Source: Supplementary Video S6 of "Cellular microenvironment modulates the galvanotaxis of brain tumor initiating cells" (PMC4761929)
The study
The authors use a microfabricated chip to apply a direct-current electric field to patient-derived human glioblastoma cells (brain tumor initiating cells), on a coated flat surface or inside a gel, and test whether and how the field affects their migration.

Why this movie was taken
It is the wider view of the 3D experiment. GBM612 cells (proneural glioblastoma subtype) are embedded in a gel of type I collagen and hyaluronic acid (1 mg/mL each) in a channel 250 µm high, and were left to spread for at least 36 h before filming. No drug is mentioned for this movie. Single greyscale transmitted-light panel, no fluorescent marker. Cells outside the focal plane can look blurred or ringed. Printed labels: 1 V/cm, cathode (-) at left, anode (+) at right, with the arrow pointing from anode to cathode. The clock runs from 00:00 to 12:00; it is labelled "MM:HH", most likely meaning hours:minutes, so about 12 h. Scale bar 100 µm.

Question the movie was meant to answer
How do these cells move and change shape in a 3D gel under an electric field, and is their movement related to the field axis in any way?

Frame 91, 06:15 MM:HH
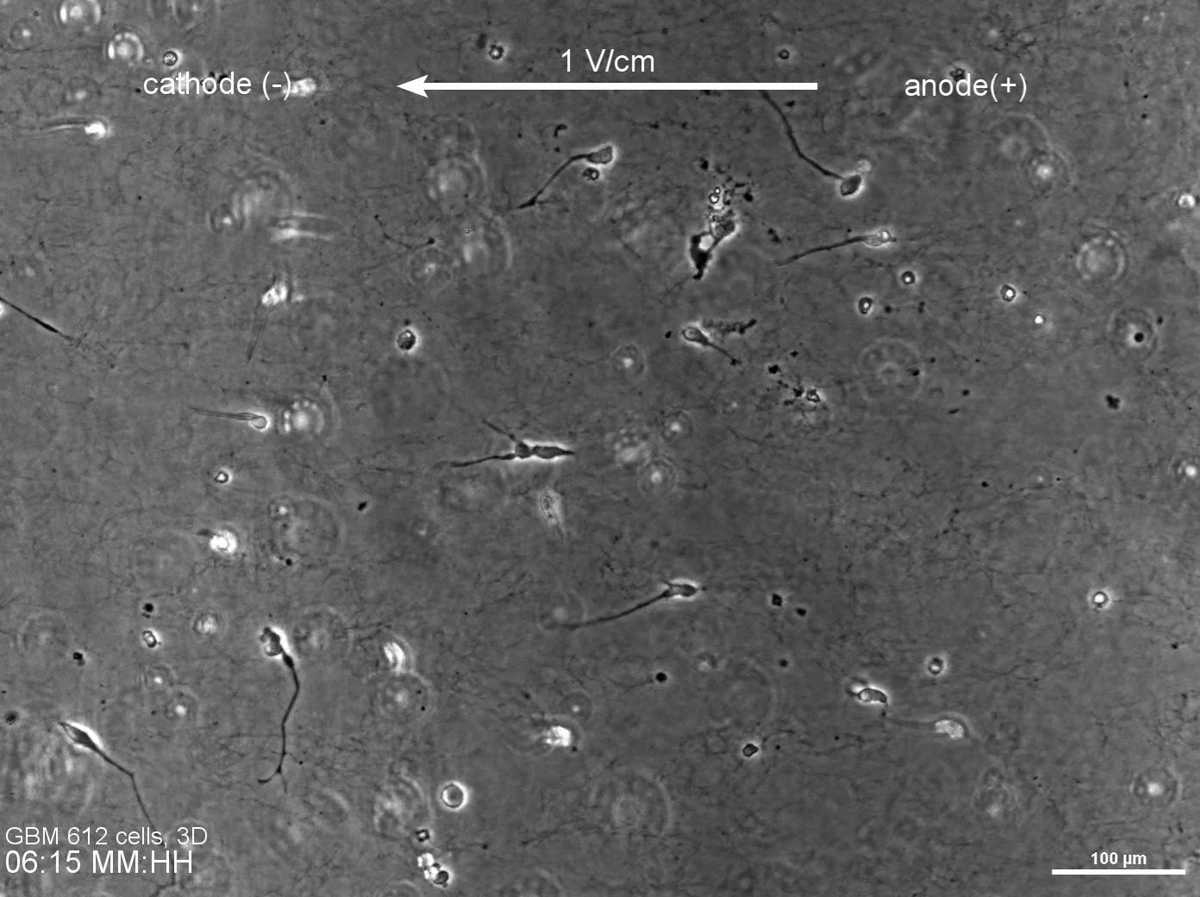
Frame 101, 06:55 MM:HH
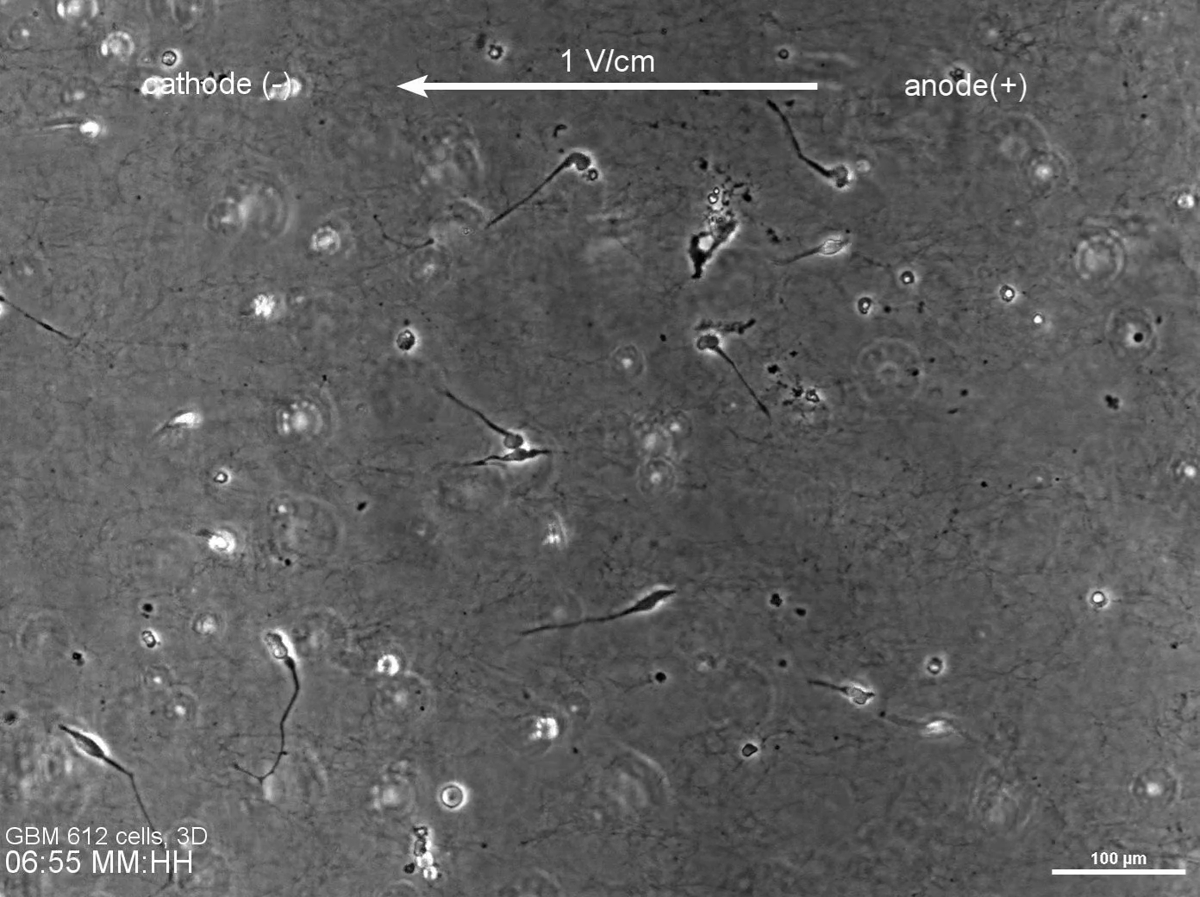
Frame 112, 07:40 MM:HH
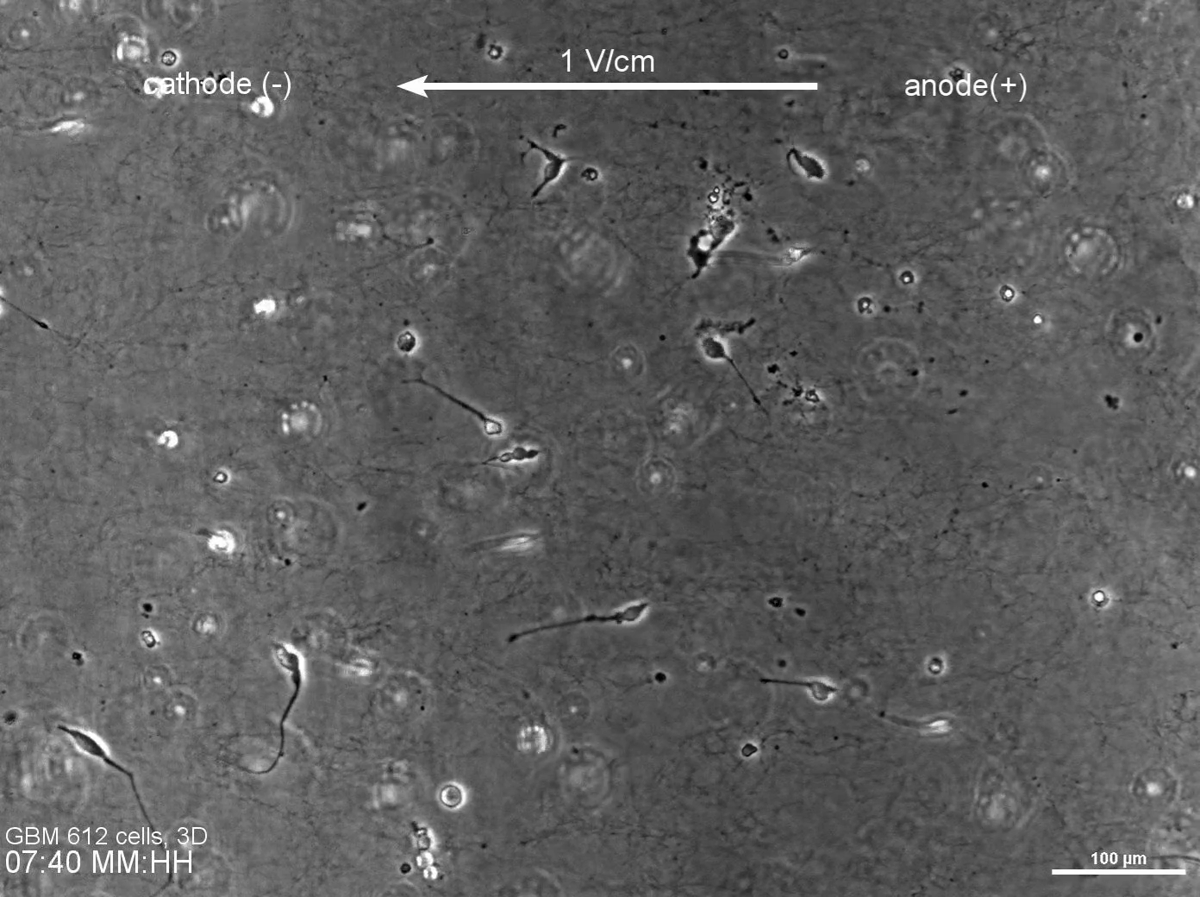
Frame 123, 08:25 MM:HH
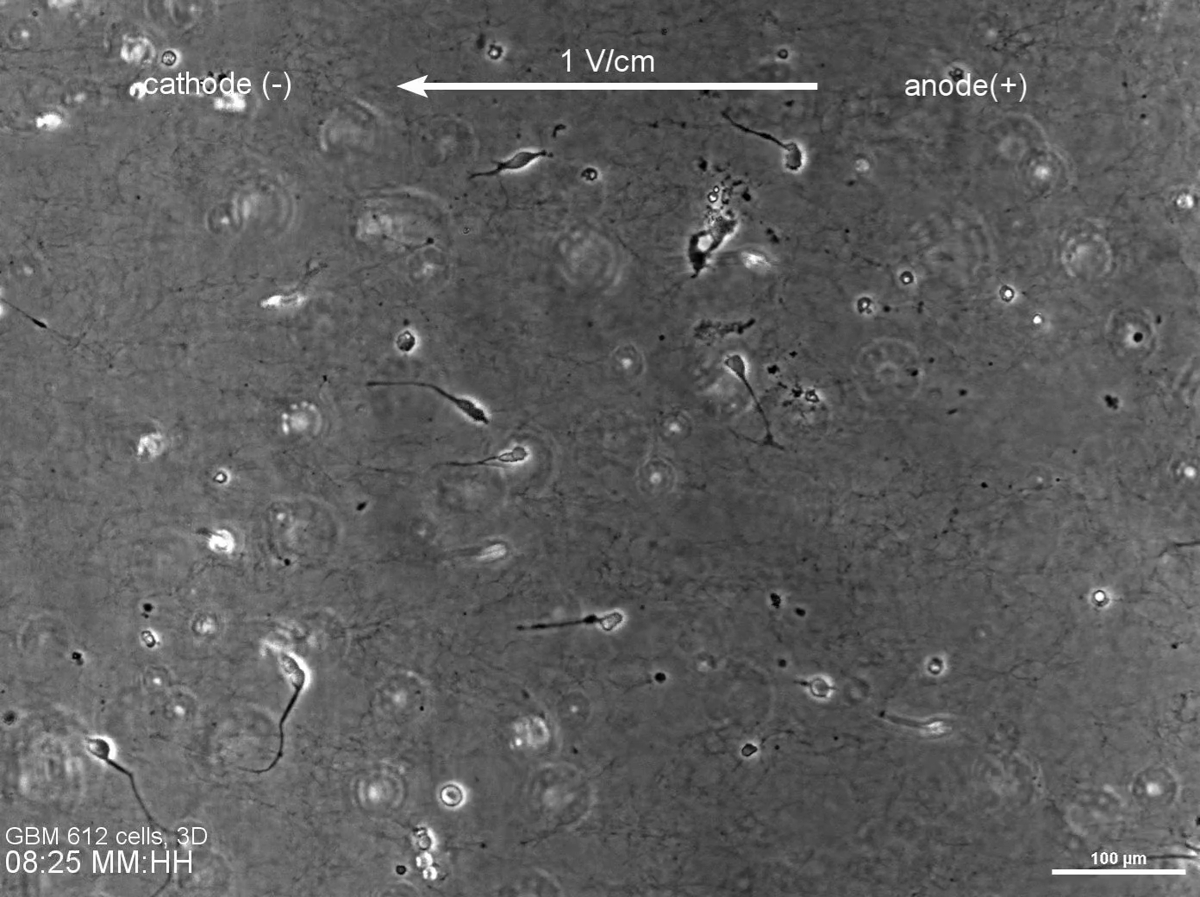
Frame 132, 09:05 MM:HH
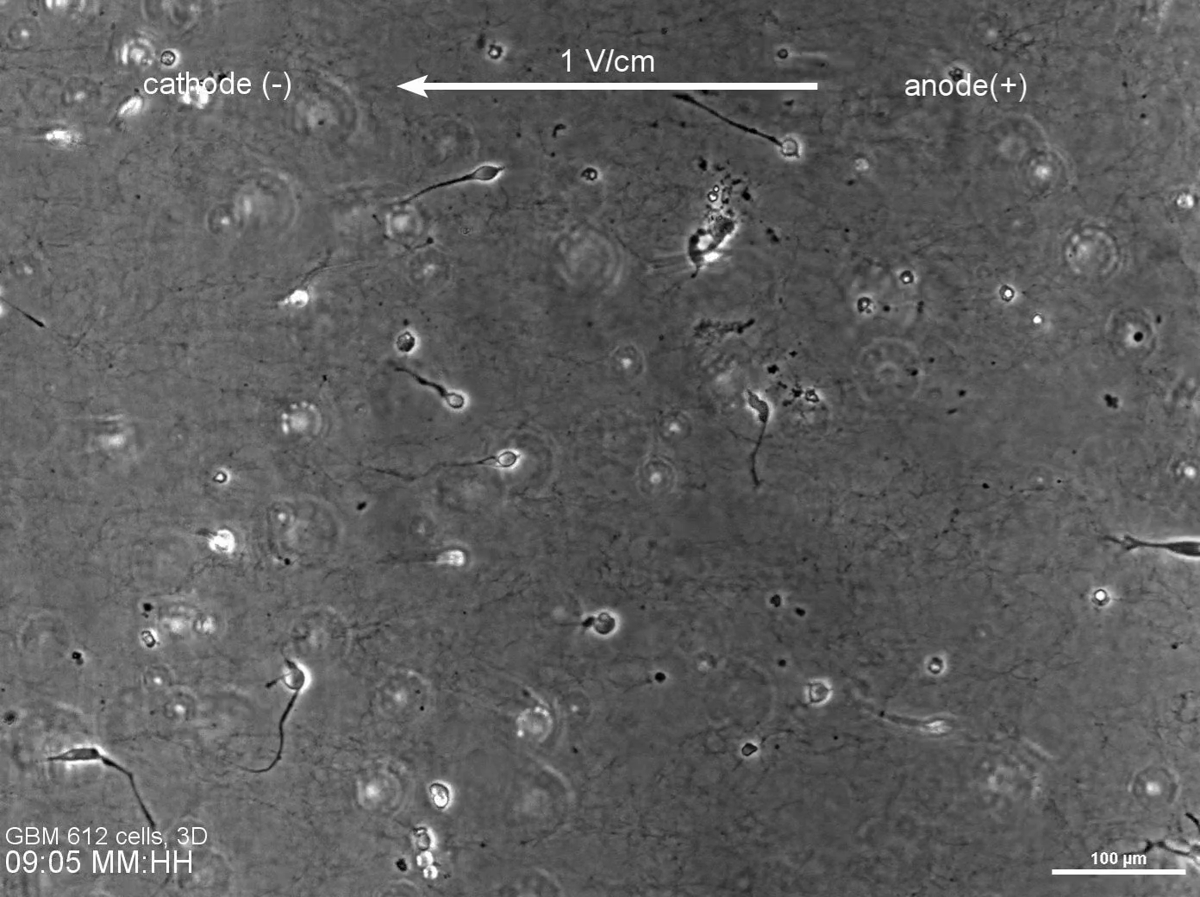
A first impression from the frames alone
The holdout cell turns toward the cathode by apparent stepwise swinging of its front over about 5 h. Seen: the process points obliquely anodeward at 06:15-08:25, across the field at about 08:50-09:35, is bent and cathode-directed at 10:10, and is straight and cathodal by 10:45-12:00. The soma moves little net distance. Other cells in this movie reverse by collapsing a front and growing a new one elsewhere, so this may be a second mode of repolarisation in which a persistent front is steered round. Inference: the field may bias the growth direction of an existing tip as well as the choice of where a new front starts. In the sampled frames, sequential replacement by new branches is a real alternative.

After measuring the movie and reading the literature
Tumour cell turns by swapping process branches
One brain tumour cell in a gel under an electric field turned its long front process from the positive towards the negative pole over about 5 h, and the main step of that turn was a new side branch replacing the old tip rather than one lasting tip swinging round; whether the field caused it is untested.

Untested first: field dependence. The set has no field-free 3D movie and no field reversal, and no full census of turns was made.

What is seen, in one cell: the glioblastoma cell beside the dark particles turns its leading process from oblique-anodal to cathodal between about 06:15 and 12:00. The soma-to-tip angle goes from 33 degrees (0 is anode) to about 90 at frames 127-135 and 167-173 at frames 166-174. Local drift is about 2 pixels.

The main step is not a steered, lasting front. At frames 118-124 the tip forks; the anodal arm is gone by frame 125. The process then points across the field and shortens from 62 um at frame 135 to 40 um at frame 139. At about frames 141-143 a sprout leaves the cathodal flank of the remaining shaft and lengthens while the old tip thins to a thread and dot. The distal segment goes from 94 degrees on the old branch to 151-162 on the new one at frames 145-152 (188 at frame 142 from two close points), while the proximal segment stays at 79-90; the shaft and body align later. The first reader's alternative, replacement by branches, fits better, but the base of the process is reused rather than withdrawn.

Evidence against a purely stepwise turn: the angle creeps from 33 to 60 over frames 91-124 and the proximal shaft drifts throughout. Some gradual steering is possible.

Two parts of the description fail. The soma moves about 91 um net. The cell was no holdout: it migrated cathodeward at frames 30-66, lost that front, and sent an anodal one from the opposite pole at frames 88-91. Under one constant field it chose both poles, which counts against reading its last turn as field choice.

Of five scorable cells viewed closely, all hand-picked, four branched from an existing process (focal; central, ambiguous; two in S7) and one made its new front from the soma. This shows that both occur, not how often. A fibre lay where the tip forked; none was detected at the final path, though weak dark lines lay nearby.

The paper describes extension and retraction cycles and plots trajectories (Fig. 5), not branching. The nearest opened paper describes interneurons splitting a growth cone and eliminating one branch. What is left as new is one example in a glioblastoma cell under a field.

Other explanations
1. Continuous steering of the tip: about 20% as the source of part of the turn, about 5% for the main step. For: gradual change over f91-124 and gradual proximal drift. Against: old tip and new sprout coexist at about f142-148.
2. Contact guidance by gel fibres: about 40% as a contributor. For: the fork lies on a fibre visible in earlier frames (early profile -12) and the f141 sprout appears beside it. Also for: faint early dark minima lie a few pixels beside later processes (-3.3 at 8 px* from the f158 path index, -3.4 at 4 px from the f131 path; *offset as listed in a check, about 6 px). Against: at the f158 path itself the early mean is +2.0, while the process gives -45. Out-of-focus or thin fibres would be missed.
3. Field-independent wandering: about 40%. One cell, both poles taken, no field-free comparison.
4. Drift, focus or a second cell mistaken for the process: under 5%.

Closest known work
Nearest, PMC11412908 (opened, passages): migrating MGE interneurons split the leading growth cone, one growth cone collapses and its branch is eliminated; growth cones rarely form anew along the process; branched processes give moderate deviations and polarity changes favour major reorientation. Same sequence of shapes; differs in cell type and has no electric field in the passages read. Left as new: one glioblastoma cell doing this in a 3D gel under a DC field.
PMC4761929 (source, opened): extension-retraction cycles and cathodal protrusion, no turning mechanism.
PMC1950908 (opened, passages): branched leading processes in interneurons and turning back after glial contact.
PMC12880755 (opened, passages): model of branched cells reorienting in chemical gradients.
PMC6503361 (opened, passages): glioma stem cells in slices, to-and-fro motion; no branch selection in passages read.
PMC2920832 (abstract only): Dictyostelium de novo versus split pseudopods.
PMC9027426 (opening only): glioblastoma galvanotaxis.

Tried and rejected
Steering of one lasting tip: rejected for the main step, not excluded for f91-124. Stationary soma: rejected. Lifelong anodal holdout: rejected. Guide fibre under the final process: none at the path, but weak dark minima nearby, so not excluded. Drift and duplicates as cause: rejected. Not done: census of every turn, blind repeat tracing, scoring of S8, field-free or field-reversal comparison.

